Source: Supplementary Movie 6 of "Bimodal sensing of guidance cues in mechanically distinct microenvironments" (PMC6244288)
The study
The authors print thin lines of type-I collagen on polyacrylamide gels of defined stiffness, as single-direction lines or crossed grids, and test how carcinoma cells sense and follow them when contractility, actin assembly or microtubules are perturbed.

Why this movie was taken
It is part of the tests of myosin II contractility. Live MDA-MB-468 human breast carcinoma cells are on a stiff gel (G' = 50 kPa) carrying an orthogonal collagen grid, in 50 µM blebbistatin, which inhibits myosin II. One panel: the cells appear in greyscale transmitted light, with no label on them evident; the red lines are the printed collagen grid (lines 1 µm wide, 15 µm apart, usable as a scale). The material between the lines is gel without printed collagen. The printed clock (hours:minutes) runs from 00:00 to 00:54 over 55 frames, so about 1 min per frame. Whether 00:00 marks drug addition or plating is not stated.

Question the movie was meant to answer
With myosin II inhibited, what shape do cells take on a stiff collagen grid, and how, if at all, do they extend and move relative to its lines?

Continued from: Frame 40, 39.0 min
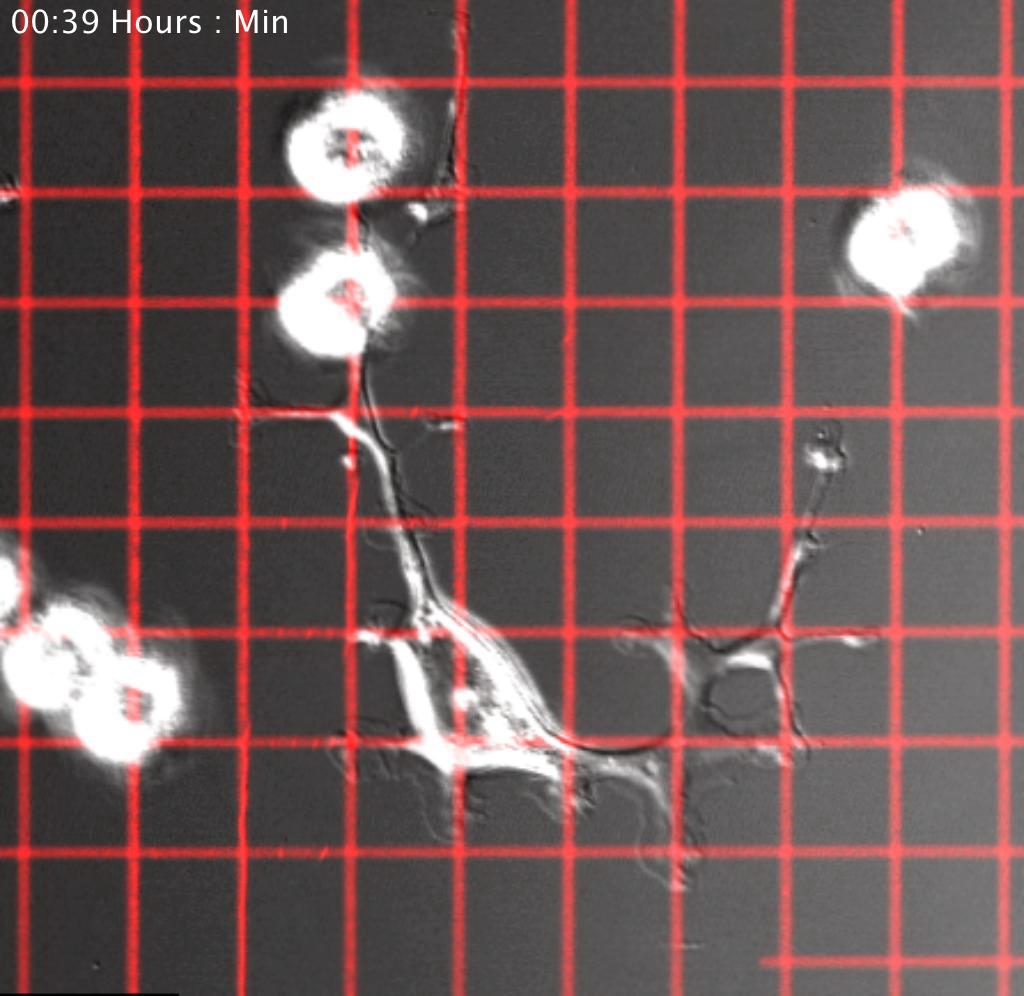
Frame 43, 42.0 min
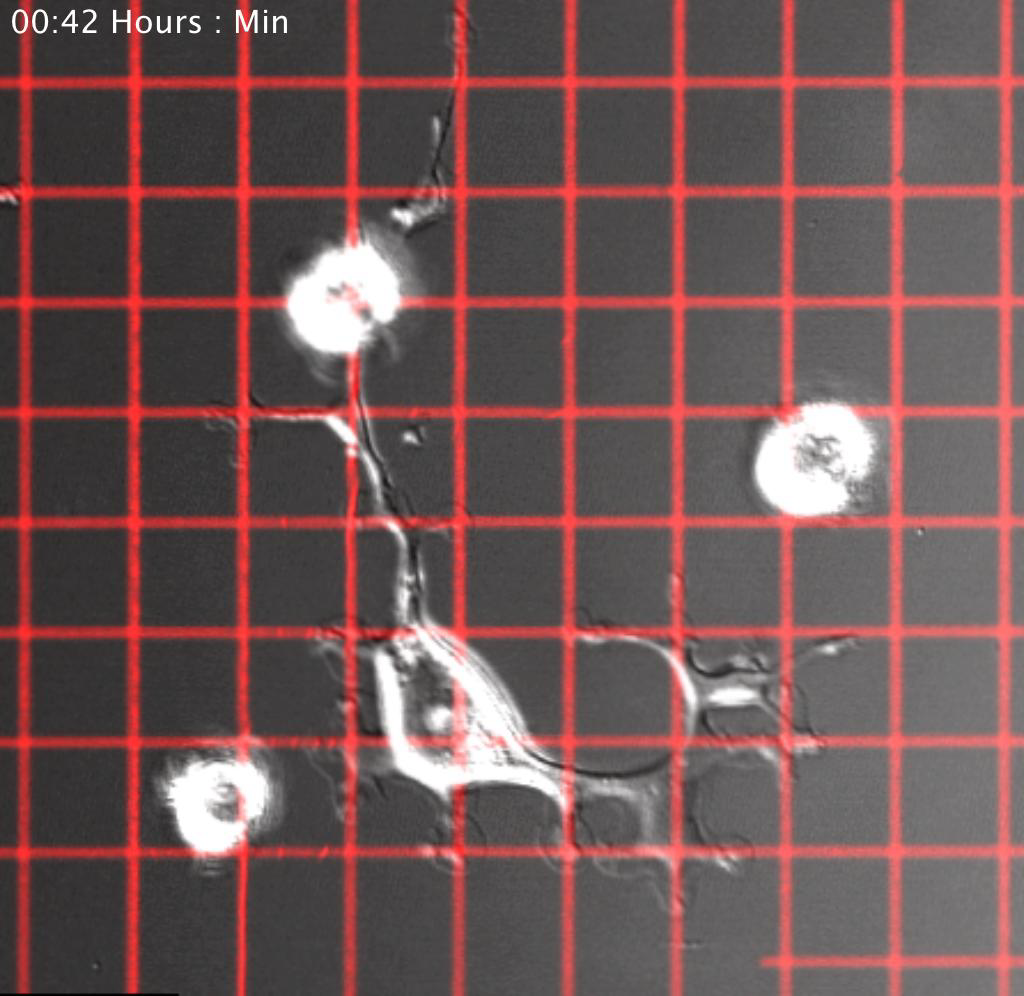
The cell is losing its right-rear anchor while it turns: its nuclear region moves about 4 µm in 3 min, now slightly more leftward than downward. The far-right strand collapses first, its tip dropping 11–12 µm per minute until it is absorbed by about 42 min. Recoil this fast suggests stored tension released with its adhesion. Losing that pull may help the body drift left, but it is unlikely to have started the turn: leftward drift had already appeared by 37–38 min, while the strand's tip was still held. New left-hand protrusions could equally draw the body over.

Actin-driven growth continues on many collagen tracks. The upper-left body arm gains 5–6 µm along its horizontal line, and the left sheet spreads along the neighbouring vertical line. At the front, all three lobes reach the next horizontal line, and the right-hand one branches along it, while thick concave edges tighten between them. The lobe turned into the bay gains another 5–6 µm.

The long upper-left cable now kinks at a crossing line, probably pinned by its fine side fibres. Its left branch still advances about 4 µm, so rear protrusion remains uncoupled from the body's movement.

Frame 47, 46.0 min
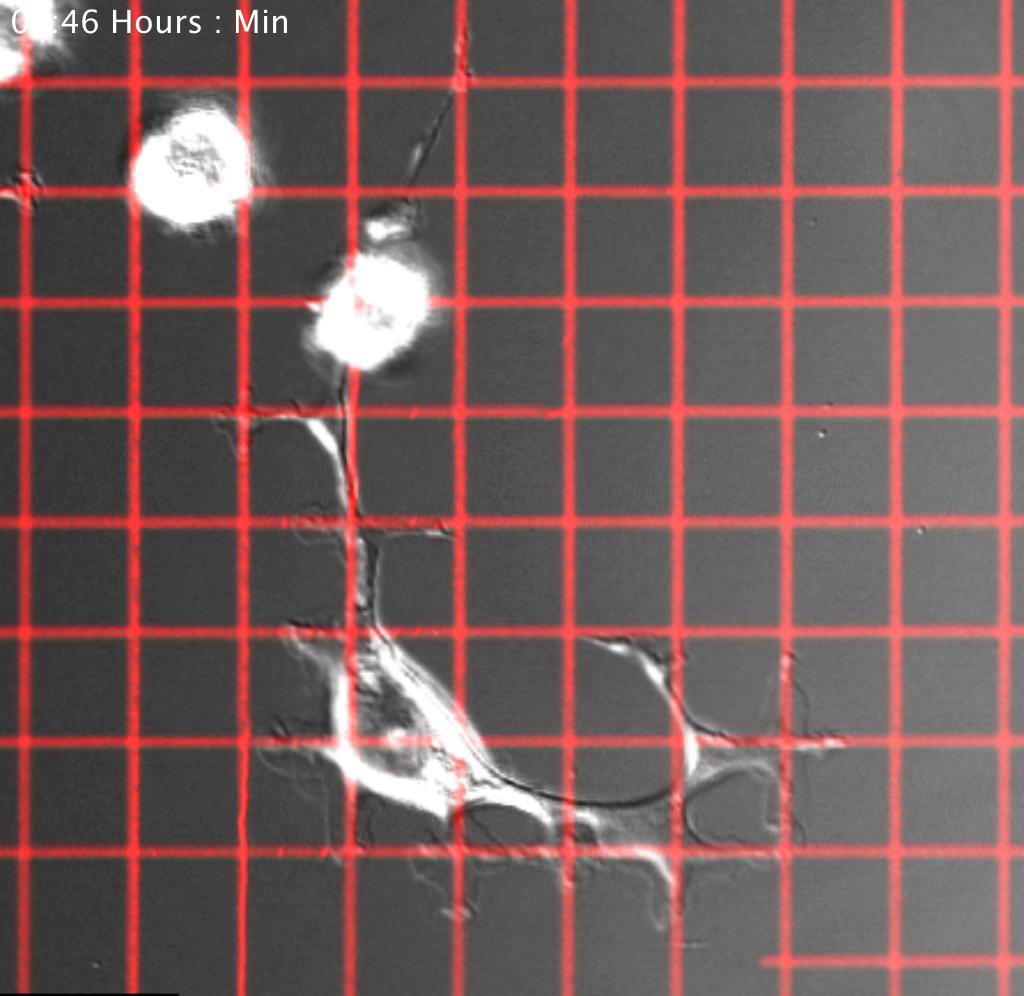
The cell is turning leftward: its nuclear region moves about 6 µm left but only 2–3 µm downward in 4 min, and the thick left margin shifts equally far, crossing a vertical collagen line. Left-hand growth probably draws the body with it: the lower-left arm gains about 6 µm along its horizontal line, the upper one 3–4 µm.

The rear neck swings left too, largely losing its kink and aligning with the collagen. Its right-hand side fibre keeps its far tip held and is drawn out taut, so the adhesion lets the fibre lengthen while the neck moves. The upper fork becomes a thinner thread, and the left branch stops gaining length.

On the right, the upper outer strand collapses by 44–45 min, while its neighbour extends along the horizontal line. Below, a branch reaches the next vertical line and meets a descending process, framing another window. At the front, growth favours the side of the turn: the left-hand lobe gains about 6 µm and a new one descends a similar distance on the next vertical line to its left, against 2–4 µm for the lobes farther right. Multi-directional protrusion therefore persists under myosin II inhibition, while the body changes course.

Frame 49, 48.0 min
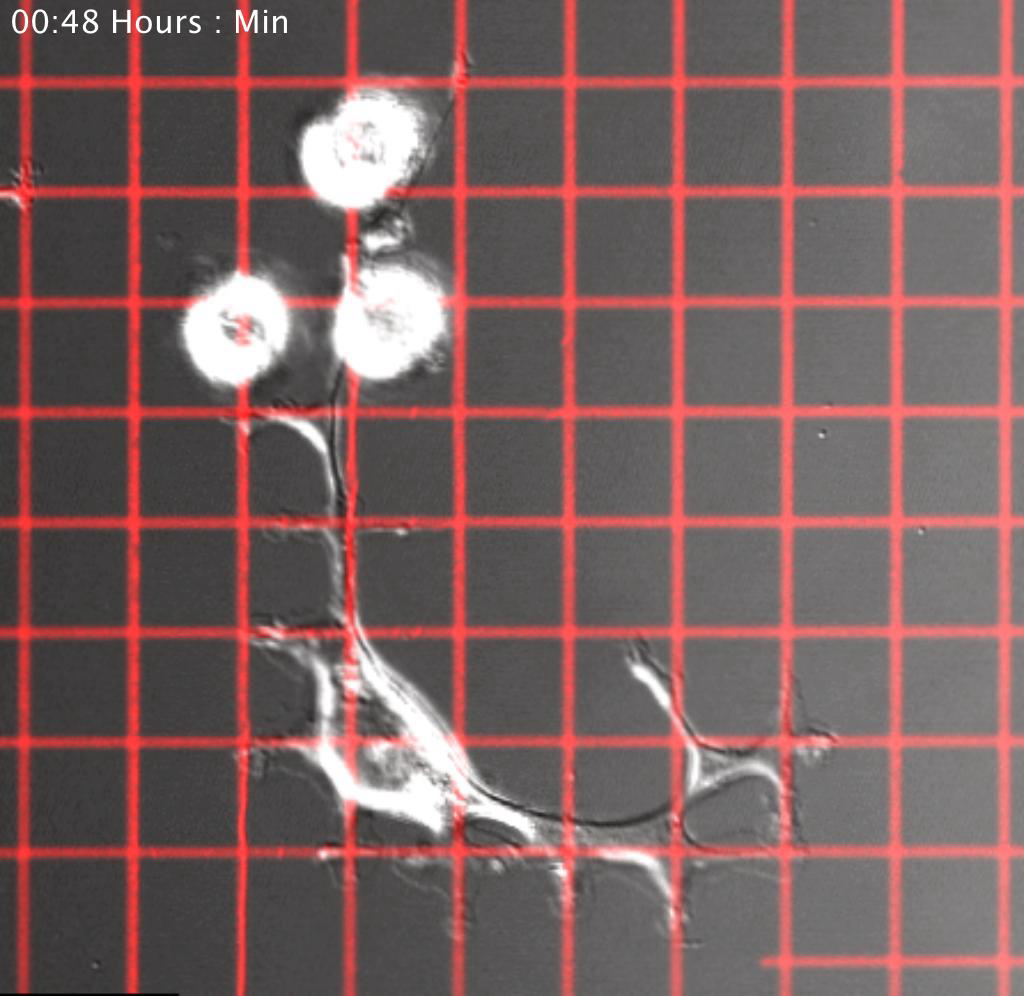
The cell keeps moving down and left under myosin II inhibition: its left margin shifts about 2–3 µm leftward, while the lower body edge and the bottom of the bay sink by about the same amount. Growth remains strongest ahead of the turn. The upper-left body arm gains about 5–6 µm along its horizontal line, and the arm below gains 3–4 µm, reaching the next vertical line. Two front lobes extend by roughly 3 µm.

The rear neck swings about 3 µm farther left, past its vertical collagen line. Its right-hand side fibre, taut but held at 46 min, now lets its tip slip about 7 µm inward, some 4–5 µm of it in the first minute, so that adhesion had not truly resisted the load. The fan on the left rear branch also shrinks toward its crossing.

On the right, the bay-facing lobe withdraws about 6 µm and tilts off its line at a steady 3 µm/min, probably reflecting adhesion loss and edge tension, with residual myosin II still possible.

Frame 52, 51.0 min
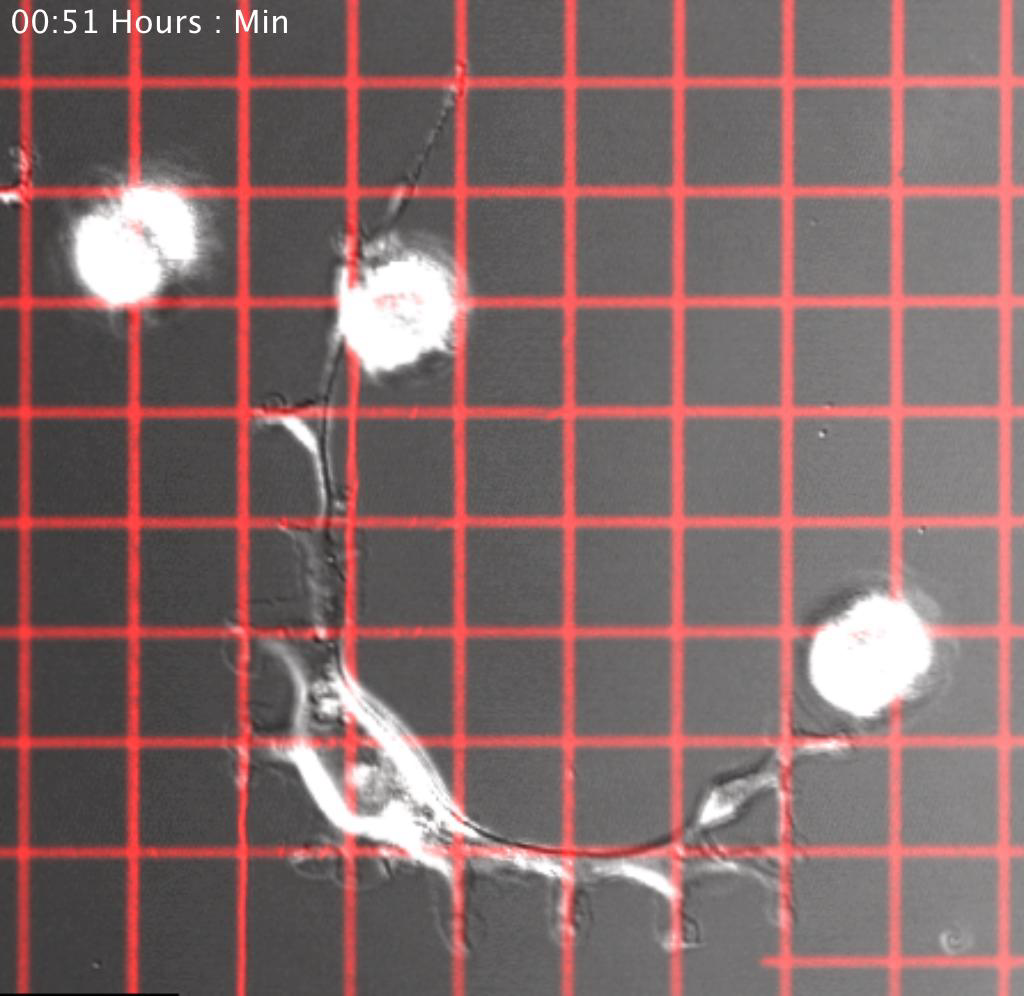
The cell keeps moving diagonally down and left under myosin II inhibition: its nucleus shifts about 2–3 µm along each axis in 3 min, its left margin about 4 µm leftward, and the bottom of the bay sinks about 4 µm. Protrusion leads again. The upper-left body arm reaches the next vertical collagen line and spreads along it with thin ruffles, the lowest left arm gains about 4 µm, and most front tips swell into rounded fans. A right-hand process also grows about 8 µm down its vertical line.

The bay-facing lobe now collapses, dropping about 10 µm in the first minute and being absorbed by 51 min. Its neighbour straightens into a taut strand to a crossing that still holds. At the rear, the left branch lets go of its crossing, its tip withdrawing about 5 µm. The neck's slipping right-hand fibre is almost gone by 50 min, and the neck swings left and broadens into thin sheet. The upper thread remains taut, so weakly contractile cells can move while dragging a very long anchored tail that gives up its side anchors one at a time.

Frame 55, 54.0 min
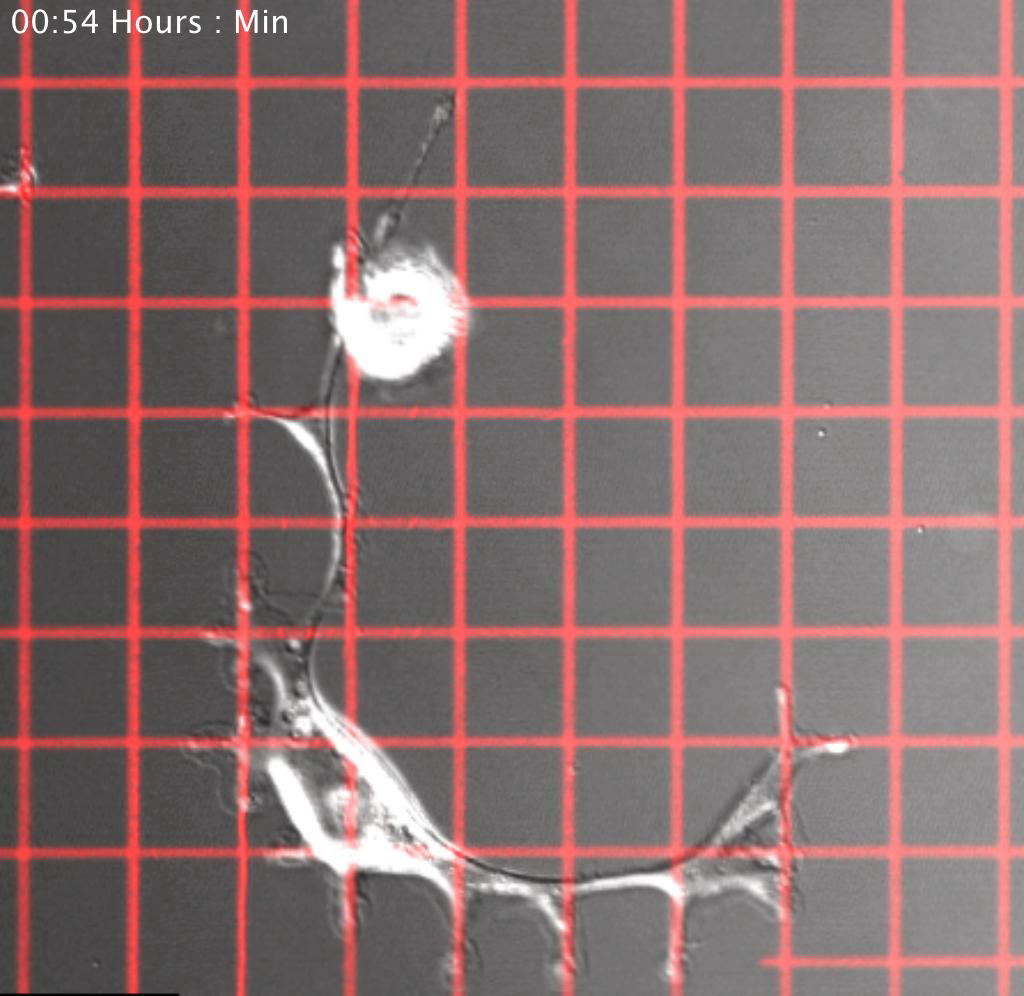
The cell keeps migrating down and left despite myosin II inhibition, its nucleus shifting about 3 µm along each axis in 3 min, while the left margin moves about 4 µm and the bay bottom 3–4 µm. Actin-driven protrusion leads: the upper-left body arm spreads roughly 9 µm up its vertical collagen line, the arm below gains about 6 µm and now reaches some 8 µm past that line, and three front tips gain 4–6 µm. On the right, the strand broadens into a web, and the short stub left on the vertical line above its crossing regrows to about 8 µm.

The rear is starting to yield. After 52 min the long thread's tip slips about 5 µm off its crossing, and the neck's sheet clears into a smooth, tensed arc, yet the left rear branch regains about 4 µm and reaches its crossing again.

So the cell takes a branched, grid-following shape and moves through local growth and uneven release. Membrane tension, or incomplete myosin II inhibition, probably supplies the pull.

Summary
The cell holds printed collagen, presumably through integrins, while actin assembly pushes its membrane outward; with myosin II inhibited, adhesions along many lines are released unevenly. At 0 min its thick body filled about one grid square, with arms along both axes spanning about 70 µm. Until about 11 min it mainly spread: arms lengthened in opposing directions at up to 2–3 µm/min, sheet crossed bare gel between arms anchored on collagen, and the body crept left by only about 0.5 µm/min.

From about 12 min the body also crept downward at 0.5–0.8 µm/min. An upper-right arm released after 14 min, a second upper arm followed by 20 min, and the body quickened to 2–3 µm/min between 18 and 21 min. Persistent downward migration at roughly 2 µm/min ran from then to 36 min. It slowed by 39 min as the path began to bend left, and ran down and left to the end, while front lobes took up successive vertical lines. By 54 min the nucleus lay roughly 65 µm from its start, and the cell trailed a tail about 80 µm long, still held at a side branch.

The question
Partly answered. The shape is clear: the cell is highly branched, with arms along both collagen axes at once (0, 13, 39 and 54 min). It extends mainly along lines, branches at crossings, and uses bare gel mostly as sheets between anchored arms. Its body also moves, crossing lines diagonally rather than tracking one (25, 39 and 54 min), so arms follow the grid more strictly than the body does. This fits work on aligned fibres, where single protrusions are guided without myosin II activity (PMC5662575).

This movie alone cannot show how far blebbistatin caused it: it has one spread cell, an undefined drug start and no readout of myosin activity. The study's other movies help. In DMSO on the same stiff grid, cells stay compact polygons with short spikes, and bodies move about 1 µm over the last two hours. In blebbistatin on a soft grid, a cell is similarly branched but its body moves only about 17 µm in 107 min. So the branched shape probably reflects the drug; a stiffness effect on speed rests on one cell each. Most rounded cells drift, but one sits over the upper-left arm from 14 min to the end, so it is probably attached and may load the tail.

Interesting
What sets direction is open. Growth of the lower sheet from 4 min, sagging of the upper-right edge and slow downward creep all preceded the first arm's release, so release did not start the movement; serial release was followed by a three- to fourfold acceleration. Likewise the leftward turn began before the far-right strand let go. Elsewhere, front protrusion or rear retraction can each start migration (PMC5863766, in Dictyostelium). Confidence: moderate for the order, low for cause. Test: cut single arms with a laser and see whether the body speeds up or changes direction.

Tension seems to persist. Smooth concave arcs span bare gel, and released strands collapse at 10 µm/min or more. Membrane tension, edge actin or incomplete inhibition could explain this; blebbistatin loses activity under blue light and precipitates at 50–100 µM (PMC4886532). Confidence: high for tension, low for source. Test: traction microscopy, tether pulling and photostable para-nitroblebbistatin.

Protrusion at the rear seems locally autonomous. The fork tip gained about 4 µm at 36–39 min, behind a beaded link, and the left branch, after losing its crossing at 48–51 min, regrew about 4 µm to it by 54 min while the body moved away. Weak long-range signalling or tension may let separate fronts coexist. Confidence: moderate, from one cell. Test: image actin and Rac activity in the tail, then sever it and follow its tips.

